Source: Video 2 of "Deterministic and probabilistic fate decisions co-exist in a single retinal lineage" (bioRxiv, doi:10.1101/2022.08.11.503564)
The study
The authors use long-term light-sheet imaging of living zebrafish embryos to follow single retinal progenitors that express the transcription factor Atoh7, and ask which cell types their daughters become. They judge fate from migration, shape and final position. They also knock down fate genes with morpholinos.

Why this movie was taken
It comes from the Prdm1a knockdown. Prdm1a is linked to photoreceptor fate specification, and the morpholino was used to interfere with the emergence of photoreceptor precursors. The grey signal is ath5:GFP-CAAX, a membrane marker driven by Atoh7 (also called Ath5), expressed mosaically after DNA injection. Single panel. The orange-yellow and purple dots, and an arrow, were added by the authors; the dots mark the two tracked daughter cells. Stacks were taken every 5 min; the printed clock runs from 0 to 915 min. Imaging in the early window began at 28 hours post fertilization; the exact age at 0 min is not given. Scale bar 10 µm. Apical and basal sides are not labelled in the frames shown.

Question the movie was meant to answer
When Prdm1a is knocked down, how do the two daughters of an Atoh7+ progenitor move, what shapes do they take, and where do they end up?

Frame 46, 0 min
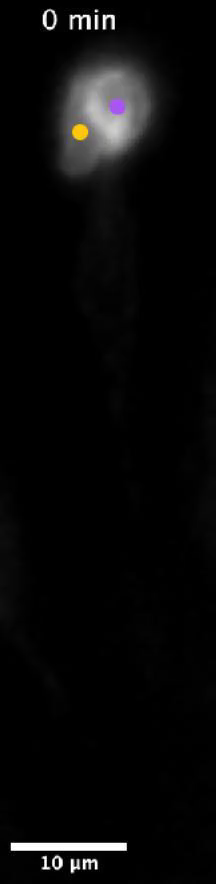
The zebrafish retina at this stage is a pseudostratified neuroepithelium whose progenitors span from the apical surface to the basal lamina and round up apically to divide. In earlier work, Atoh7+ progenitors commonly divide into unlike daughters: one becomes a retinal ganglion cell, typically inheriting the basal process and moving its soma basally, while the sister often becomes a photoreceptor precursor, which moves away from the apical surface and then returns. Instead of a ganglion cell, the division can make an amacrine or horizontal cell. In mouse, loss of Prdm1 (Blimp1) shifts photoreceptors toward bipolar fate (PMC5568747), so this knockdown asks where a sister goes when that route is impaired.

The progenitor has probably just divided: two daughters lie pressed together, the membrane reporter outlining one rounded cell and a smaller, dimmer profile beside it. The difference may reflect tilt or depth as much as real asymmetry in size. A much fainter profile runs nearly 30 µm from beneath the pair, about 5 µm wide at first and then tapering to a thin strand. Only the strand is thin enough to be the mother's basal process; the broad part may be a weakly labelled neighbour behind it. If the taper points basally, the pair sits apically. Neither daughter yet shows a neuronal shape or a separate path, so their fates cannot be read here.

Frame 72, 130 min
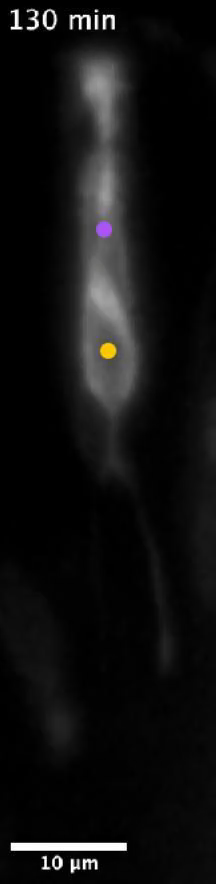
Both daughters have left the division site and moved basally, still tethered by a thick apical process, which supports the earlier orientation with the pair born apically. They stayed near their birthplace for about 20 min, moved quickly until about 70 min, rose roughly 4 µm together by 95 min and then drifted back. The orange-marked daughter is now about 19 µm below its start. The purple-marked one travelled about 10 µm by 45 min and has since hovered near there, so the sisters have gone from side by side to stacked, with an oblique membrane boundary between them.

The fast phase is probably active translocation; in zebrafish ganglion cells it depends on stabilised microtubules and an attached basal process (PMC5767219). Here a bright, curved basal process runs on from the base of the orange-marked soma, though overlap keeps its ownership provisional. A dim third cell, rounded beside the pair apically at 20-35 min, has followed them down and lies half hidden just basal to the orange-marked soma, with a fainter basal process of its own.

The orange-marked daughter's lead would fit a future ganglion cell. The other's stall does not yet reveal a Prdm1a effect, since normal photoreceptor precursors also move basally first, and its apical shift since 110 min is too small to call a return.

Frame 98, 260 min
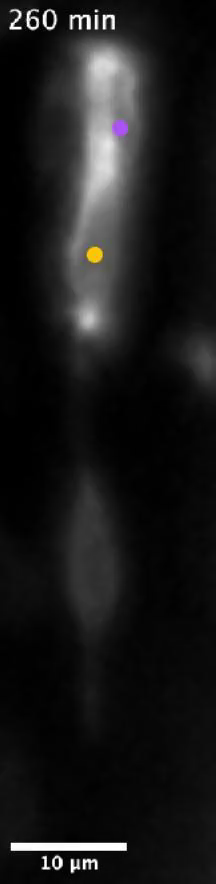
Both daughters end this interval nearer the apical surface, but out of step, and a third cell overtakes them. The bright basal process withdraws between 130 and 150 min. The dim, unmarked cell behind the pair then emerges and moves basally, from about 10 µm below the orange-marked soma at 160 min to over 20 µm at 200 min, becoming spindle-shaped, as a newborn ganglion cell might.

The purple-marked soma wavered around its earlier depth until 235 min, then rose nearly 7 µm within 5 min and has stayed high, beside the thick apical process. This basal-then-apical path resembles that of a photoreceptor precursor. In earlier work actomyosin drove that return, so a similar switch is possible. Return alone does not establish photoreceptor fate, and Prdm1a knockdown has not blocked it.

The orange-marked soma rose about 6 µm between 210 and 225 min, sank back by 245 min, then rose about 8 µm by 255 min, ending some 8 µm above its 130-min position. At 240-250 min a bright-tipped extension reached about 24 µm below it; by 255 min a bright bulb sits just beneath the soma, suggesting rapid retraction, though the spindle-shaped cell overlaps this path. The lost basal process and the reversal weaken my ganglion-cell reading.

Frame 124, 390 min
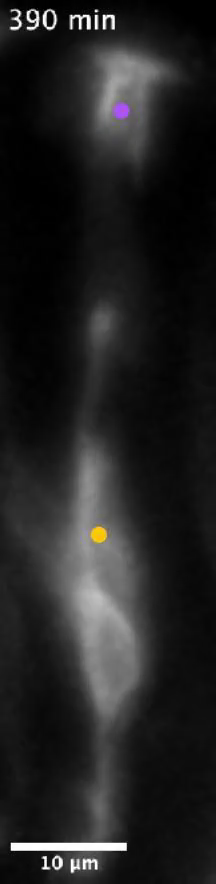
The sisters have now separated. The orange-marked daughter moves deep into the retina while the purple-marked one stays apical. The orange-marked soma dropped about 10 µm between 260 and 280 min, then continued more slowly and unevenly, ending some 24 µm deeper and stretched against the unmarked spindle-shaped cell. Its rise before 260 min was therefore transient. The descent puts a ganglion-cell fate back in play, but amacrine cells also travel far basally (PMC5767219).

A thin apical process still reached the sister's level at 380 min. At 385 min it ends in a bulb about 10 µm below the sister, and at 390 min nearly 20 µm below, so it has detached and is retracting at roughly 2 µm per minute. Newborn ganglion cells do this after basal translocation (PMC1636330), and amacrine cells also lose apical contact. The process runs as a separate bright stripe along the orange-marked soma toward the apical tip of the spindle-shaped cell, so either could own it. That neighbour has its own basal process, and its overlap hides any that the orange-marked cell may have.

The purple-marked cell has held its depth within about 4 µm, compact and broadening apically, with a short basal projection by 390 min. Sustained docking there fits a photoreceptor precursor, yet another fate under Prdm1a knockdown is not excluded.

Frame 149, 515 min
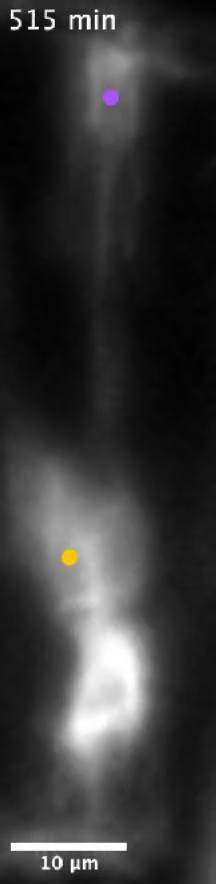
The apical process completes its retraction while the orange-marked daughter stalls. Its tip dropped about 10 µm by 410 min, then shortened more slowly into a thick stub that merged with the cell bodies by 475 min, as expected once apical attachment is lost. The stub leads smoothly into the brightening unmarked neighbour, which makes that cell its likelier owner. The neighbour has compacted, after showing a basal process ending in a bright foot, so it looks ganglion-cell-like. The orange-marked soma sank about 4 µm by 435 min and came back up, ending only about 2 µm deeper and just apical to it. This stall weakens the ganglion-cell reading and leaves an amacrine-like fate open.

Another dim, unmarked soma appears directly beneath the purple-marked cell at 420 min and slides about 20 µm basally by 440-450 min, settling beside the orange-marked soma. It trails a thin apical process behind it, and by the end a strand over 20 µm long joins it to the purple-marked cell's base. The strand is therefore most simply the dim cell's apical attachment, not a basal process of the purple-marked daughter, which remains docked and compact.

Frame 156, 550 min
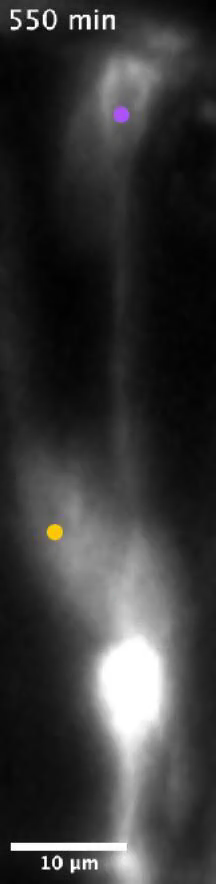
The orange-marked daughter has stopped descending and now eases apically, about 3 µm between 520 and 550 min. It slides obliquely off the bright neighbour that lies basal to it. The drift is small but steady after 530 min, and no new apical process accompanies it. Active movement or displacement by crowding could each explain it. Settling apical to a ganglion-cell-like neighbour fits an amacrine-like position better than the ganglion cell layer, though a later descent remains possible.

The neighbour's membrane signal shifts from the apical to the basal part of its soma by 540 min. The soma then rounds up above a clear basal process with a bright foot, strengthening its own ganglion-cell reading.

The purple-marked cell holds its apical position. The thin strand beneath it now runs continuously for about 30 µm, from this soma's base to the dim cell beside the orange-marked one. It persists in the wake of that cell's descent, so it is probably still the dim cell's apical process and gives no evidence of a bipolar-like fate.

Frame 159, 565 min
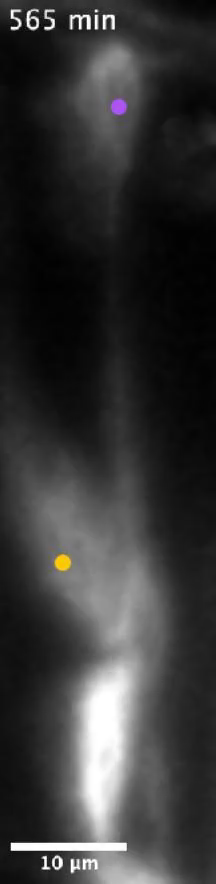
The bright neighbour resumes moving basally, and its soma stretches into its own basal process. Its rounded body becomes a spindle within 15 min: the wide part slides about 5 µm deeper, the basal neck fills, and a dimmer interior ringed by membrane appears in the lower half. This probably reflects the nucleus and cytoplasm squeezing down the process, as expected of a ganglion cell still settling, though crowding could also reshape it.

The orange-marked daughter drops about 3 µm by 560 min, then barely moves, so the apical drift I linked to an amacrine-like position was only a transient excursion. It still lies apical to the neighbour, perhaps entering space the neighbour vacates, and its fate stays open.

The purple-marked cell remains docked apically. The thin process widens into the dim cell beside the orange-marked one, and a faint strand continues basally past the bright neighbour. That slightly favours the dim cell as its owner, as a bipolar-shaped neuroepithelial cell.

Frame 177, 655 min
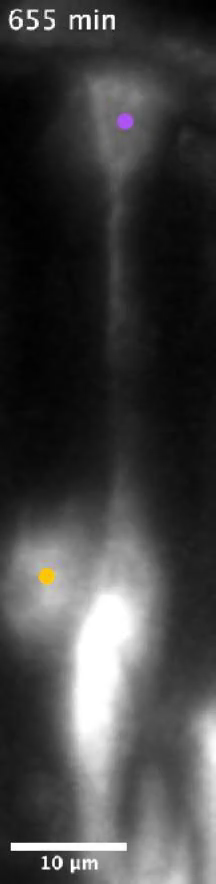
The purple-marked daughter stays docked apically while its shape polarises. From 595 min its soma becomes a cone with a broad, flat apical end, tapering toward the thin strand beneath. The strand was interrupted for several micrometres below this soma at 580 min and continuous again by 590 min; afterwards it is brightest nearest the purple-marked cell, with gaps and beads at 625 min. It could still be the dim cell's apical process, with its beaded upper part lying against the purple-marked cell's base, or that cell may have added a process of its own over the same path. An apical end with a basal taper would suit a bipolar-like cell, but also an immature photoreceptor, so the shape does not decide.

The orange-marked daughter stays within about 2 µm of its earlier depth. It loses its oblique apical extension and, after 625 min, rounds up beside the dim cell. Stalling without a visible axon favours an amacrine-like fate over a ganglion cell, though tentatively.

The bright neighbour did not sustain its descent: it rounded above its basal process, then shifted apically about 6 µm between 640 and 655 min, perhaps pushed by crowding.

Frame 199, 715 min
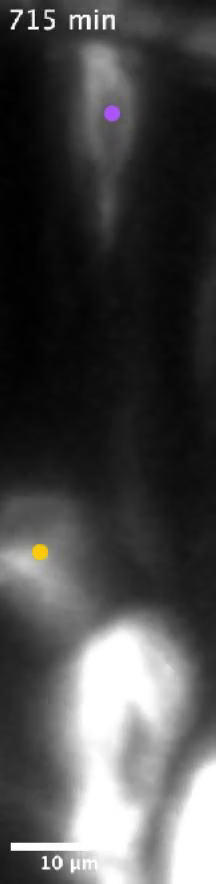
A lower cell withdraws its apical process, showing that most of the long strand belonged to it. The strand parts from the purple-marked cell at 660-665 min; its beaded tip then drops from about 13 to 27 µm below the marked soma by 680 min and joins a tapered peak beside the orange-marked cell by 685 min. Such apical retraction is expected of a ganglion or amacrine cell after basal translocation. The peak is gone by 715 min, leaving a broad rounded mass. The dim cell and bright neighbour probably overlap there, so either could have contracted.

Once freed of the strand, the purple-marked daughter has only a short taper, ending about 6 µm below the marked soma at 675 min. It then extends a basal process of its own, reaching about 16 µm by 700-705 min and nearly 19 µm at 710 min, before shrinking to about 13 µm at 715 min. Photoreceptor precursors in this study's control movie show spikes of up to about 11 µm, so this process is unusually long while the apical end stays docked. It is too unstable to call a bipolar axon.

The orange-marked daughter wavers by about 3-4 µm and tapers obliquely basally by 715 min, without a clear axon; amacrine-like remains tentative.

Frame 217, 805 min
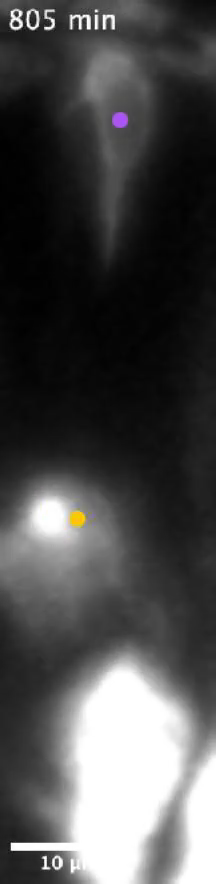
The orange-marked daughter ends its descent without becoming a ganglion-shaped cell. It rises about 3 µm by 730 min, then wavers over about 4 µm in depth, dipping at 780 min and recovering by 805 min, and shifts about 3 µm sideways after 790 min. Its broad oblique basal taper still reaches toward the bright neighbour at 775 min, but is gone by 790 min, leaving a rounded soma separated from that cell. The taper was therefore a transient extension rather than an axon, which modestly strengthens the amacrine-like reading. A bright focus condenses beside this soma by 805 min; folded membrane, a process seen end-on or an overlapping cell could explain it.

The purple-marked daughter stays docked apically while its basal process remains dynamic: it shortens to about 9 µm below the marked soma by 725-730 min, regrows to about 13 µm by 740-745 min, and varies as the soma's base broadens at 760-775 min. By 805 min it tapers again, ending about 14 µm below the marked soma. It is holding this shape without steadily extending, so bipolar-like and immature photoreceptor fates both remain open.

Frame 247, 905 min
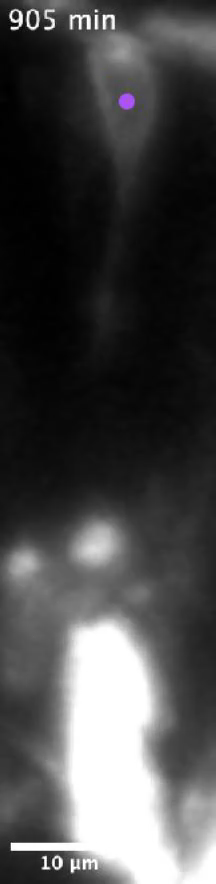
The purple-marked daughter builds a longer basal process while its soma stays docked apically. The process first shortens to about 11 µm below the marked soma at 825-835 min, lengthens to 15-18 µm by 840-850 min and holds near 16-17 µm until 880 min. It can be followed only to about 11 µm at 890 min, then reaches about 18 µm at 900 min, where the authors' arrowheads mark it, and about 23 µm at 905 min. Cytoskeletal outgrowth and withdrawal probably drive these swings, though tilt may contribute. The net growth and teardrop soma look bipolar-like, but no lasting basal foot has formed and the soma has not left the apical surface, so the cell matches neither a settled bipolar cell nor a typical photoreceptor precursor.

The orange-marked daughter was last marked at 815 min. The bright focus beside it gives way to a lumpy patch by 830-845 min, then to rounded bodies about 3 µm across that shift position, and no single soma outline can be followed there. Membrane remodelling, overlapping cells or fragmentation of a dying cell could explain them, so its amacrine-like fate remains unconfirmed.

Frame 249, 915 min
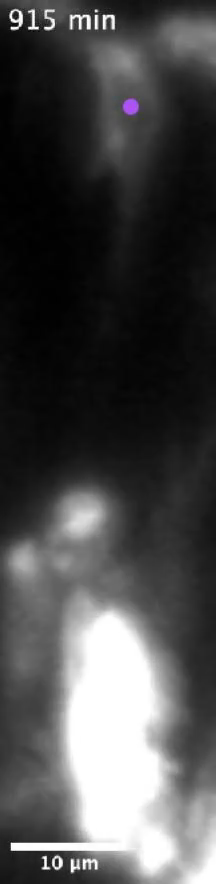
The purple-marked daughter ends the movie docked apically, its soma moving less than 1 µm, while its basal process becomes harder to follow. The strand still reaches a faint bead about 21 µm below the marked soma at 910 min, but by 915 min it can be traced only about 15 µm, beside a short new spur at the soma's base. That may be renewed retraction, as earlier, or a tilt out of focus; one frame cannot decide. A return to the apical side followed by a restless basal process shows that the cell has not settled into a plain columnar photoreceptor-precursor shape under Prdm1a knockdown. A bipolar-like shift is one explanation, but an immature photoreceptor or an unresolved state remains possible without a fate marker.

The larger rounded body above the bright cell drifts about 2-3 µm, mostly apically, while the smaller one barely moves. At 2-3 µm across, they could be fragments of a dying cell or parts of an overlapping one, so the orange-marked sister's fate remains unresolved.

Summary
Newborn retinal neurons use basal and apical processes to move through the neuroepithelium to their layers. Two daughters of an Atoh7+ progenitor started together at the presumed apical side (0 min) and moved basally by 130 min, with an unmarked dim cell following them. The purple-marked daughter turned back abruptly at 235-240 min and stayed docked apically. The long strand beneath it from about 435 min was mostly the trailing apical process of another dim cell, which retracted at 660-685 min. The purple-marked cell then made its own basal process, which repeatedly grew and shrank: about 16-19 µm below the soma at 700-710 min, 9 µm at 730 min and 23 µm at 905 min.

The orange-marked daughter lost the basal process it seemed to hold by 150 min, wavered, then descended after 260 min, lying about 35 µm below its start by 390 min. It stayed near that depth and lost its oblique extensions. It was last marked at 815 min. The first follower had meanwhile overtaken the pair and became the bright, ganglion-like neighbour, the likelier owner of an apical process that retracted at 385-475 min. Cytoskeletal forces probably drove these movements, but the membrane reporter does not show them.

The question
Partly answered. The purple-marked daughter made a basal-then-apical excursion and stayed apical (390, 565, 715 and 915 min), so knockdown did not block that path here. Its later shape is unusual. Photoreceptor precursors in the study's control movie have basal spikes of up to about 11 µm, though those recordings stop by 670 min. The bipolar cell in the Atoh7/Ptf1a knockdown movie leaves the apical edge and keeps a foot about 33 µm below its soma, which this cell never does. It therefore matches neither reference; a partial bipolar-like shift, as mouse Prdm1 loss might suggest (PMC5568747), is only one possibility. The orange-marked daughter went basal and stopped just apical to a ganglion-like cell, without a visible axon. This fits an inhibitory neuron, whose directed descent gives way to less directed movement (PMC5767219), but it showed no clear basal arbor like that of the control amacrine cell. The authors' title card calls the pair an inhibitory neuron and a cell of undefined state, which agrees with these paths. One pair without a fate marker cannot show that the knockdown caused either outcome.

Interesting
1. The orange-marked daughter twice reversed apically before its main descent (210-225 and 245-255 min), and a bright-tipped basal extension was pulled in during the second. Early basal movement may be uncommitted, or neighbours may have displaced it. Confidence: moderate for the movement, low for the cause. Test: track nuclei and microtubules in many sister pairs, with and without knockdown.

2. The purple-marked daughter's basal process repeatedly lengthened and shortened while its soma stayed docked (675-915 min). It may be searching for a target layer, or failing to stabilise because fate is unresolved. Confidence: fairly high for the dynamics, low for the function. Test: image sparse labels at higher resolution with bipolar (vsx1) and photoreceptor (crx) reporters, comparing age-matched controls.

3. Rounded bodies 2-3 µm across occupied the orange-marked daughter's former region after about 860 min. They could be fragments of a dying cell, which would mean cell loss rather than a fate switch, or overlapping neighbours. Confidence: low. Test: a live caspase or annexin V reporter, with p53 co-knockdown to control for morpholino toxicity.

